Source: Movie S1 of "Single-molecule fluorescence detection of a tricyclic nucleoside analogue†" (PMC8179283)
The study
The authors design and synthesise ABN, a tricyclic pyrimidine nucleoside analogue with a push-pull conjugated system, meant to be fluorescent while keeping a Watson-Crick hydrogen-bonding face. They measure its fluorescence as a free nucleoside and in DNA oligonucleotides, and test it as a probe under one-photon and two-photon excitation.

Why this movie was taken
It is the example movie for the one-photon test. There are no cells and no DNA: free ABN nucleoside, diluted in PBS to a 100 nM working concentration, is adsorbed on a plasma-cleaned glass coverslip and imaged by total internal reflection fluorescence microscopy under constant irradiation. Grey level is ABN's own emission; there is no other label. A text title card comes first, then a single square greyscale field on a black surround. Scale bar 5 µm (from the card). The paper reports 100 ms integrations at 0.2 kW cm⁻² and a 15 s movie for its figure; whether this file is that recording is not stated, and no clock is printed.

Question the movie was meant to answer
What emission, if any, can be seen from surface-immobilised ABN under one-photon excitation, and how does it behave over time under continuous illumination?

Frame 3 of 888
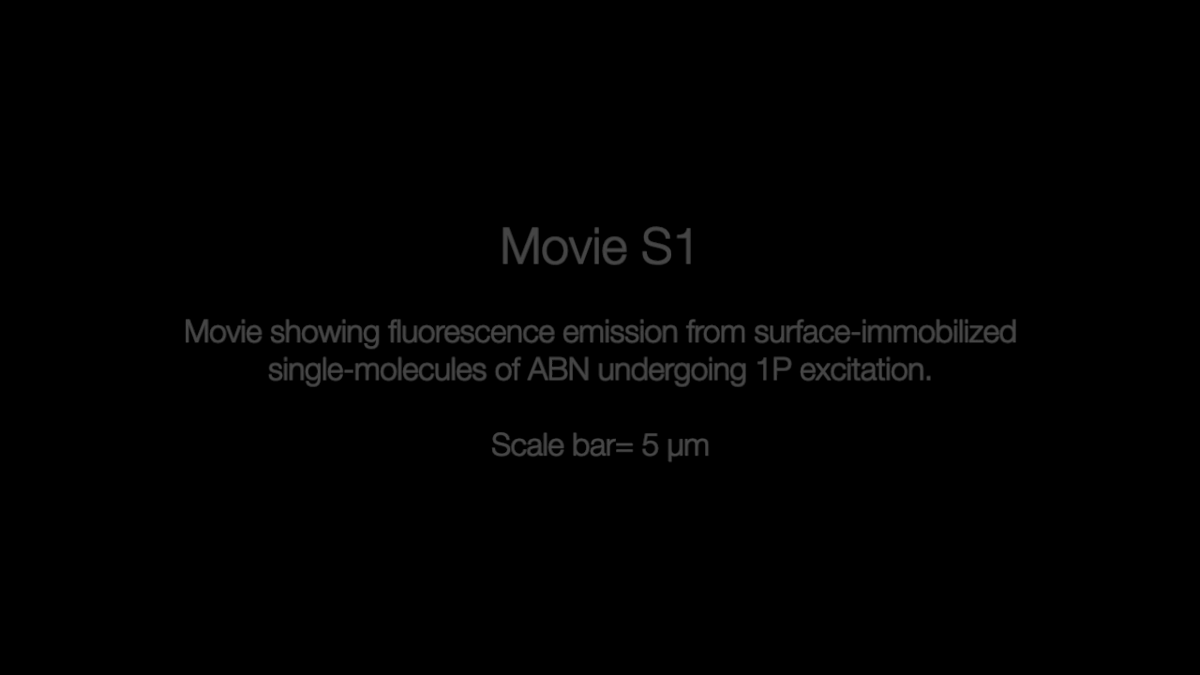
The system is deliberately minimal: free ABN nucleosides, a sugar carrying a tricyclic pyrimidine, stuck to clean glass under PBS, with no DNA, polymerase or cell. Natural nucleobases barely fluoresce because their excited states relax to the ground state within about a picosecond. ABN's fused rings and push-pull electron system are designed to slow that loss, so that an absorbed photon can be returned as emission while the base keeps its Watson-Crick face for pairing.

The evanescent field excites only molecules within roughly 100-200 nm of the glass, so adsorbed ABN should stand out against dissolved ABN. Continuous one-photon excitation then tests how brightly each molecule emits and how long it lasts. In other dyes, a lone emitter typically holds a steady level, may blink through dark states such as the triplet, and bleaches in one abrupt step, whereas a cluster fades through several steps or gradually. Desorption would also end a spot's signal suddenly.

No ABN emission is on view yet. The frame holds only the title card, whose "single-molecules" is the authors' description; the recording still has to support it, through sparse, diffraction-limited spots that switch off in single steps.

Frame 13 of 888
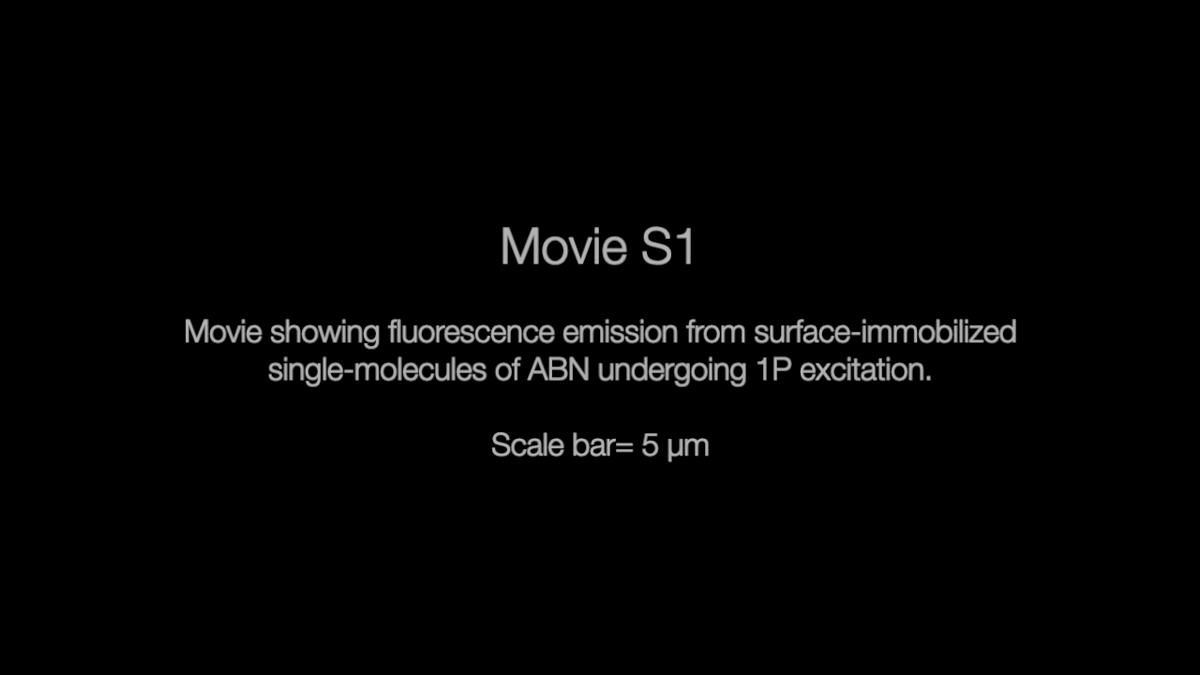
The ABN molecules are still not on view: only the title card has brightened, an editing fade-in that carries no fluorescence. Nothing can yet be said about whether adsorbed ABN emits, blinks or bleaches, and this stretch of the file should not be counted as illumination time.

One point matters for reading the first real field. Because excitation is continuous, any molecules exposed before the recording begins may already have bleached, so the spots present at its start would be the survivors of that earlier exposure rather than everything that adsorbed. How long the sample was lit beforehand is not stated, so the number of spots at the start will probably give only a lower limit on the ABN bound to the glass, and apparent lifetimes will run from the start of recording, not necessarily from first excitation.

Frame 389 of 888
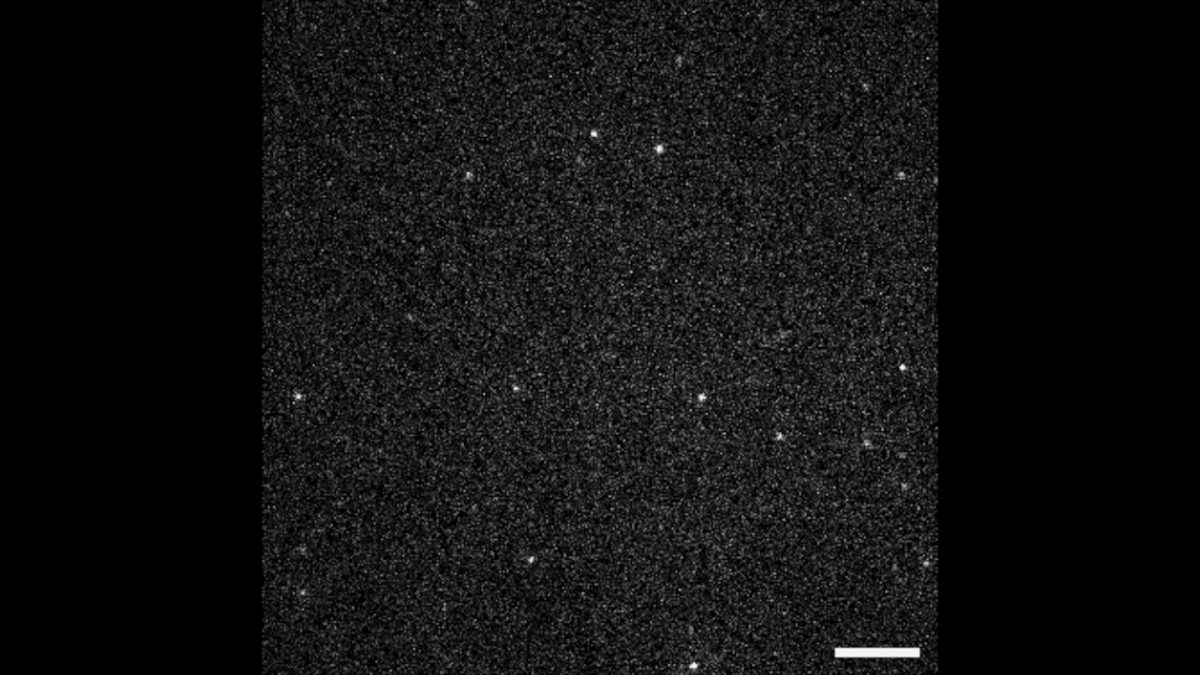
Adsorbed ABN is probably now returning absorbed light as emission bright enough to register point by point: about fifteen clear spots and several fainter ones stand above the grainy background in a field about 40 µm wide. The recording has only just cut in, so this is its opening population. Each spot is about 0.3 µm across at half height, close to the diffraction limit, and most neighbours lie micrometres apart. Such sparse adsorption makes it plausible that many spots are lone nucleosides, because chance overlap would be rare, but small aggregates would look the same size.

The spots differ in brightness. A molecule's dipole orientation on the glass, its local quenching, or dark intervals within an exposure could cause this, as could two or more ABN molecules in one spot. Dissolved ABN diffuses too fast to form a spot and would add only haze. Without a bare-glass control here, fluorescent impurities cannot be excluded.

One field cannot show blinking or bleaching; whether these spots switch off in single steps is the next test.

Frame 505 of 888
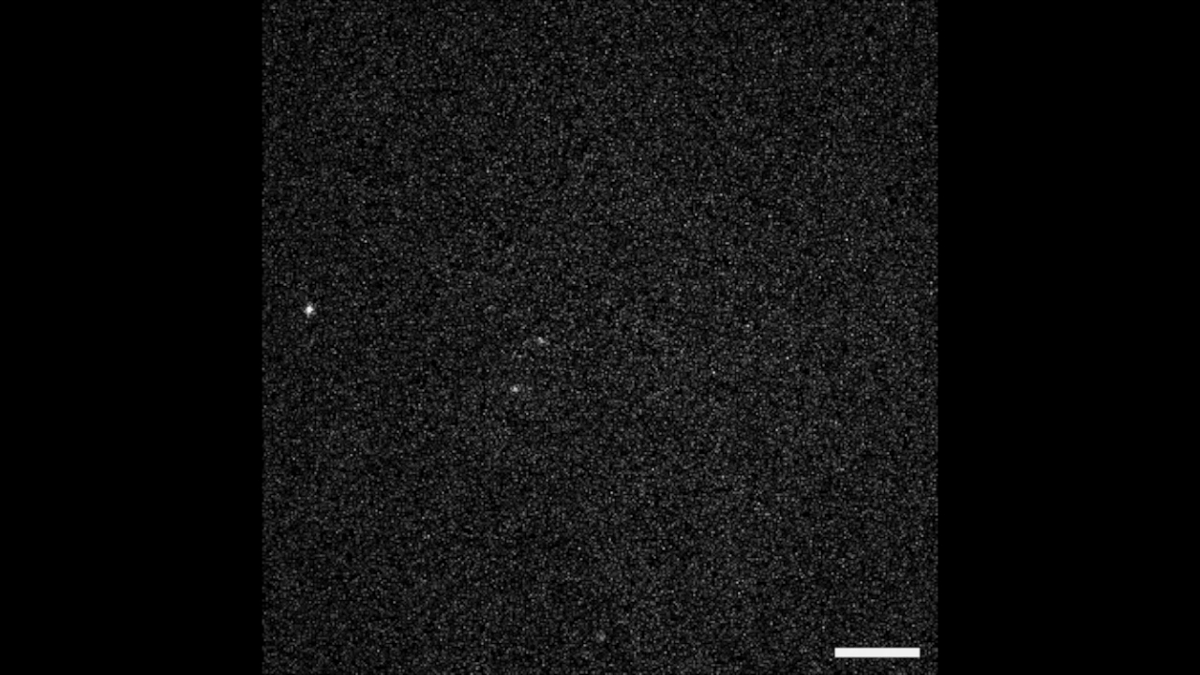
Under continuous excitation the emitting ABN population falls quickly and then levels off, as expected if most molecules bleach early while others keep lighting. The number of clear spots halves within about five successive images, roughly half a second if each is the reported 100 ms integration, and drops to about three to six by mid-interval; a few stay lit afterwards. Desorption could contribute.

Most spots that stay lit for several images vanish abruptly, from near their usual level to nothing within one or two images. One emitter in the lower right brightens, fluctuates, then disappears in a single step. That pattern fits one ABN per spot, although simultaneous detachment of a small cluster would look alike. The brightest early spot in the upper field is an exception: it fades over several images and flickers back weakly, so it may hold several molecules.

New emitters appear at sites that were dark at the start. One near the left edge lights, dims briefly, recovers and persists, through either fresh adsorption or exit from a long dark state. One near the centre stays lit throughout, so survival varies widely.

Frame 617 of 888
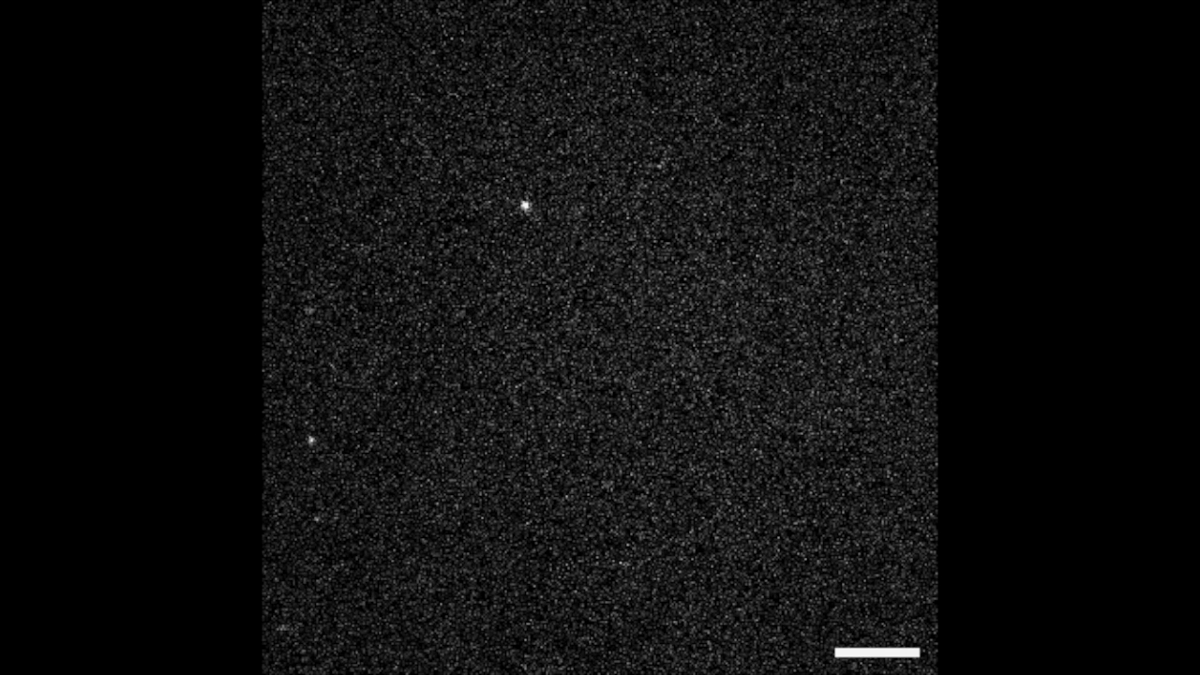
The surface is now in sparse turnover: individual ABN emitters, if that is what the spots are, light and go dark within a few images, while the emitting number falls to a low level. About four spots become five to seven, fall to one or none around mid-interval, then end at two clear and a few faint ones after a long sparse stretch.

The central emitter that had stayed lit so far now goes out abruptly. Some sites return. The bright left-edge emitter switches off early, yet a faint one reappears there at the end. A site near the centre goes dark for two images, returns brighter, then vanishes. One in the upper field lights twice, and one in the lower left, briefly lit at the start of the recording, comes back for about five images. These returns fall within about a tenth of a micrometre of the earlier position, which favours recovery from a long dark state, although a sticky glass site capturing successive molecules would look alike. Disappearance therefore cannot be equated with bleaching.

The brightest emitter now, in the upper field, occupies a site that was dark before; a newly adsorbed molecule or one that began dark would both fit. Losses are again mostly abrupt, as expected for single molecules.

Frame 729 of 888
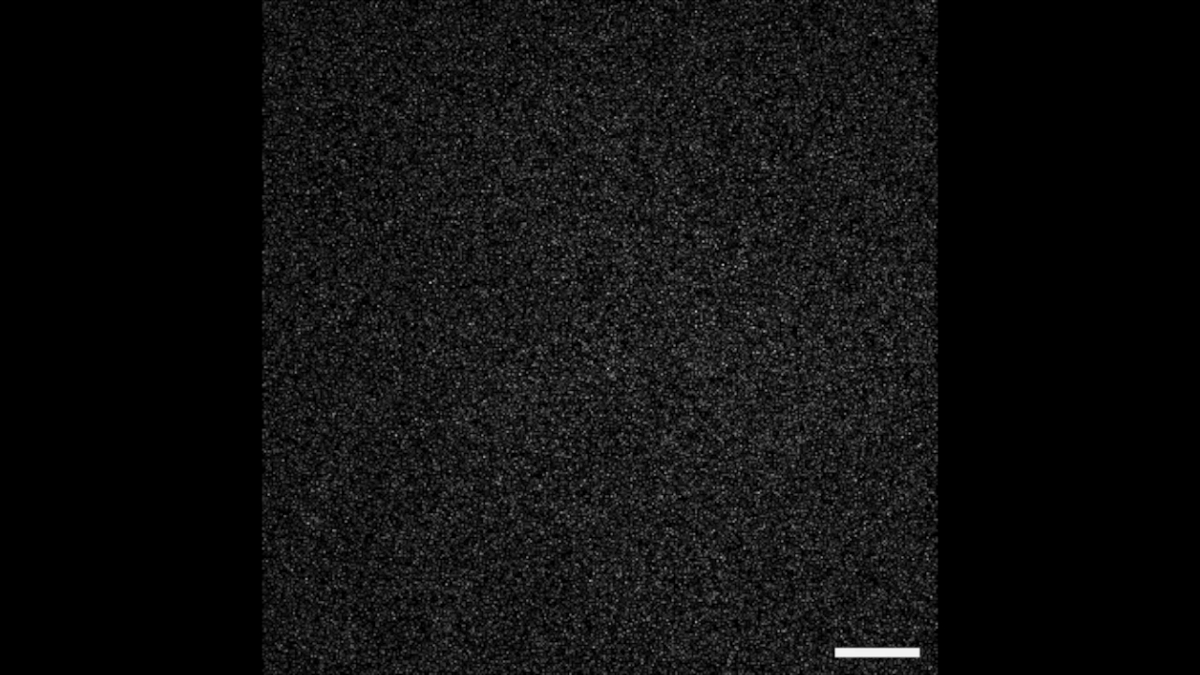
ABN emission continues as sparse, intermittent turnover, not as a steady run-down. The bright upper emitter and its left-edge companions soon go dark, but others light elsewhere, with up to about three clear spots together before the number falls to one or none. None is visible now, yet a compact spot shone in the lower field only an image earlier, so this darkness is a short gap.

Most spots last only a few images. One in the left field flashes brightly, weakens in successive images and goes out. On the right, two emitters about 2 µm apart share one image; one is almost gone in the next while its neighbour holds a level for a few images, dims and disappears. A weak emitter in the lower field lasts about ten images, and one at the left edge goes dark and relights, so survival and blinking vary between sites.

Emitters now light at a low rate close to that of the previous sparse stretch, far below the rate at the start. A bound pool largely used up early, with a few dark molecules still recovering, could explain this; so could slow adsorption or occasional surface impurities. The cause of loss is unresolved.

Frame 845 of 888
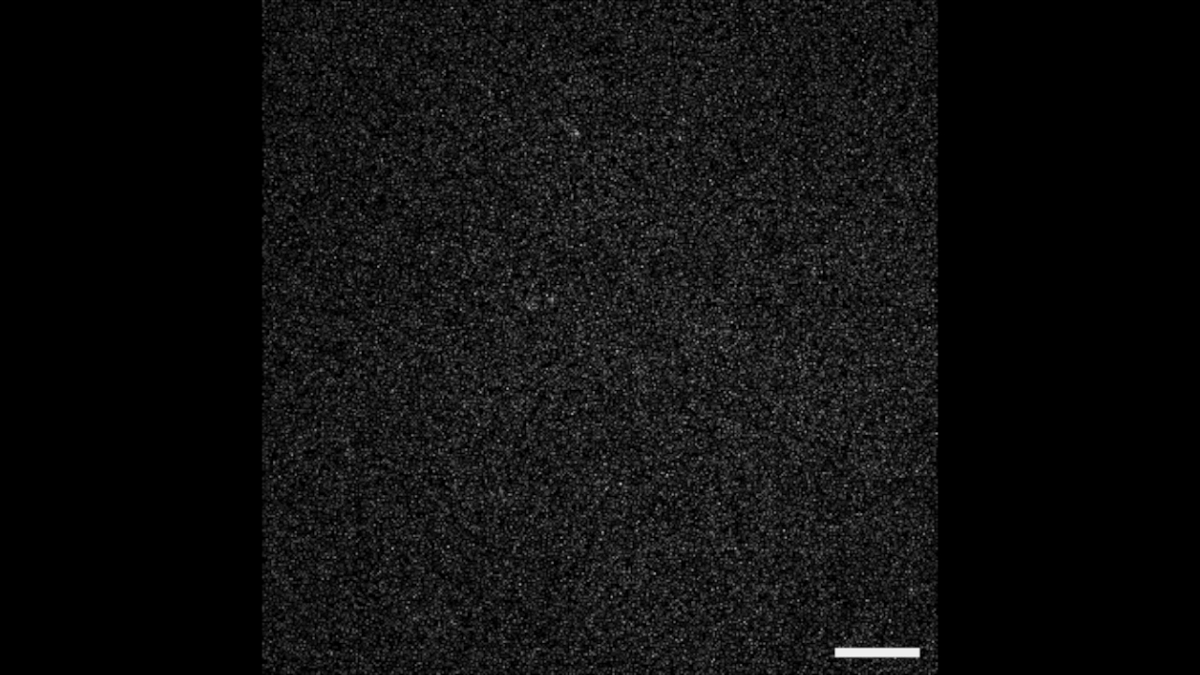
Few ABN sites emit at any moment now, and many images hold none, yet the surface is not spent. A compact spot flashes near the centre early in the interval. Soon afterwards the left-field site that had shone and gone dark earlier relights clearly, at the same place to within about a tenth of a micrometre, while another spot lights briefly below the centre. A weak spot follows on the right. A dark stretch of several images comes next, broken near the end by a bright single-image flash in the lower field. Three faint emitters are lit now, one in the upper field and two about 1 µm apart near the centre; these remain tentative.

The returning left-field site shows that a long dark gap does not mean permanent bleaching, unless the glass there captures a second molecule. Cumulative bleaching, perhaps with detachment, still best explains why so few emit together. The late flashes may come from molecules leaving dark states, slow adsorption or impurities.

The background is little changed, so excitation probably continues, and spots that do light are as compact as early ones, so focus drift is unlikely to explain the scarcity.

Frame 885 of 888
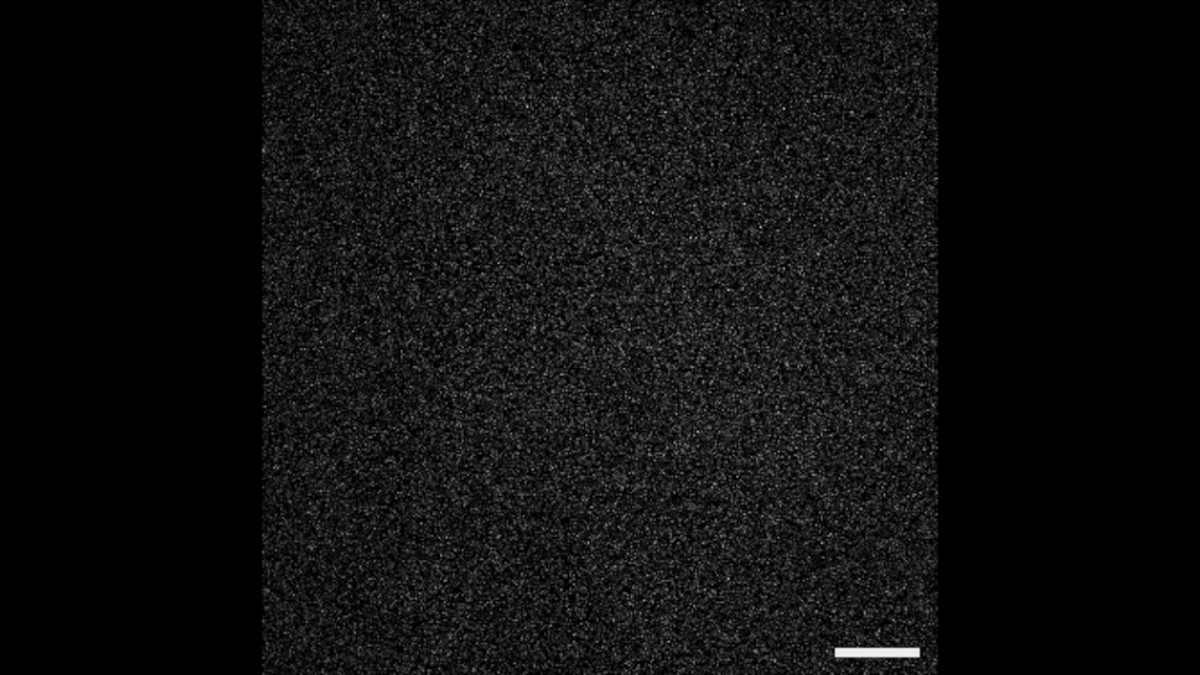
The remaining ABN still switches on and off, though nothing emits clearly at the end. The upper-field emitter I called tentative now looks real: it almost disappears for one image, returns brighter at the same site, stays lit with fluctuating brightness for six images, then vanishes within one. Its return fits a molecule leaving a dark state, although a second molecule captured at that site would look the same. Its sudden loss fits a single emitter bleaching, detaching or going dark again.

Of the central pair, one emitter fades first and its neighbour soon follows; a faint spot below them is equally brief.

Overall, the movie supports detectable one-photon emission from sparse surface sites, with intermittency and a net decline under illumination. The mostly abrupt losses, together with small spot size and sparseness, make single-molecule emission likely for many spots, but not for every one, and a bare-glass control is still needed to show that each is ABN. The final darkness may be bleaching or another dark interval, since earlier gaps ended with new emission.

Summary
ABN is a nucleoside whose fused, push-pull base is designed to return absorbed light as emission, where natural bases lose it within about a picosecond. Here free ABN sits on glass under PBS, and the evanescent field excites only molecules near the surface. No clock is printed, so times are frame numbers. The title card carries no data; the recording starts at frame 389 and holds 100 successive images, about 10 s if each is the reported 100 ms integration.

At frame 389, about fifteen clear, near-diffraction-limited spots are emitting, with several fainter ones. The number halves within about five images and is three to six near frame 447. From about frame 539 usually none to three are lit, with some sites relighting and new ones appearing. Frame 729 is dark, but clear flashes return around 739-763 and 839-843, one upper-field emitter holds from 855 to 883, and none stands out at 885.

Cumulative bleaching of most bound ABN, with recovery from dark states or slow adsorption, is the simplest explanation. Detachment could also contribute.

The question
The movie answers much of this. Surface sites give detectable one-photon emission as sparse spots about 0.3 µm wide. Under what is described as constant illumination, they switch on and off and their number falls steeply at first, then stays low and intermittent.

Of 39 losses in which a spot had been lit for at least three images, 38 were complete within two images, much as expected for single emitters and less like pairs or clusters. At least one early upper-field spot faded gradually and may hold several molecules. Single-molecule emission is therefore likely for many spots, but abrupt detachment could look alike. Without bare glass, impurities cannot be excluded. Bleaching, desorption and long dark states are not separated, and earlier exposure is unknown, so lifetimes cannot be stated.

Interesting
1. About ten sites go dark and relight at the same place, including a left-field site lit at frames 639-653 and again at 755-763. Repeat emission is fairly certain; its cause is not. In two-photon solution measurements, free ABN's triplet lasts only about 17 µs [PMC12777068], far too short for gaps of several images, so a radical or other long-lived dark form is a better guess. Changing oxygen, reductants and laser power would test this; washing away free ABN would test recapture by a sticky site.

2. Emitters also light at sites that were dark before, often early on and then at a low, fairly steady rate after about frame 539. A bound pool mostly used up early, plus slow adsorption, dark-state recovery or impurities, could explain this. Elsewhere, plasma-cleaned glass still carried about 5.5 × 10⁵ emitting impurities per cm² [PMC6210800], which would be roughly nine in a field this size, though under different excitation; so impurities matter most for the sparse late flashes. Pausing illumination, with and without free ABN, and imaging bare glass would separate these.

3. Loss is fast. Other work also found rapid one-photon bleaching of ABN, and strong protection of the free nucleoside by mercaptoethylamine with an oxygen scavenger [PMC12777068]. Repeating this movie in that buffer would ask whether the same protection holds on glass. Survival and brightness also differ between sites; dipole orientation, contact with glass or several molecules per spot are guesses that polarised excitation and a dilution series could test.

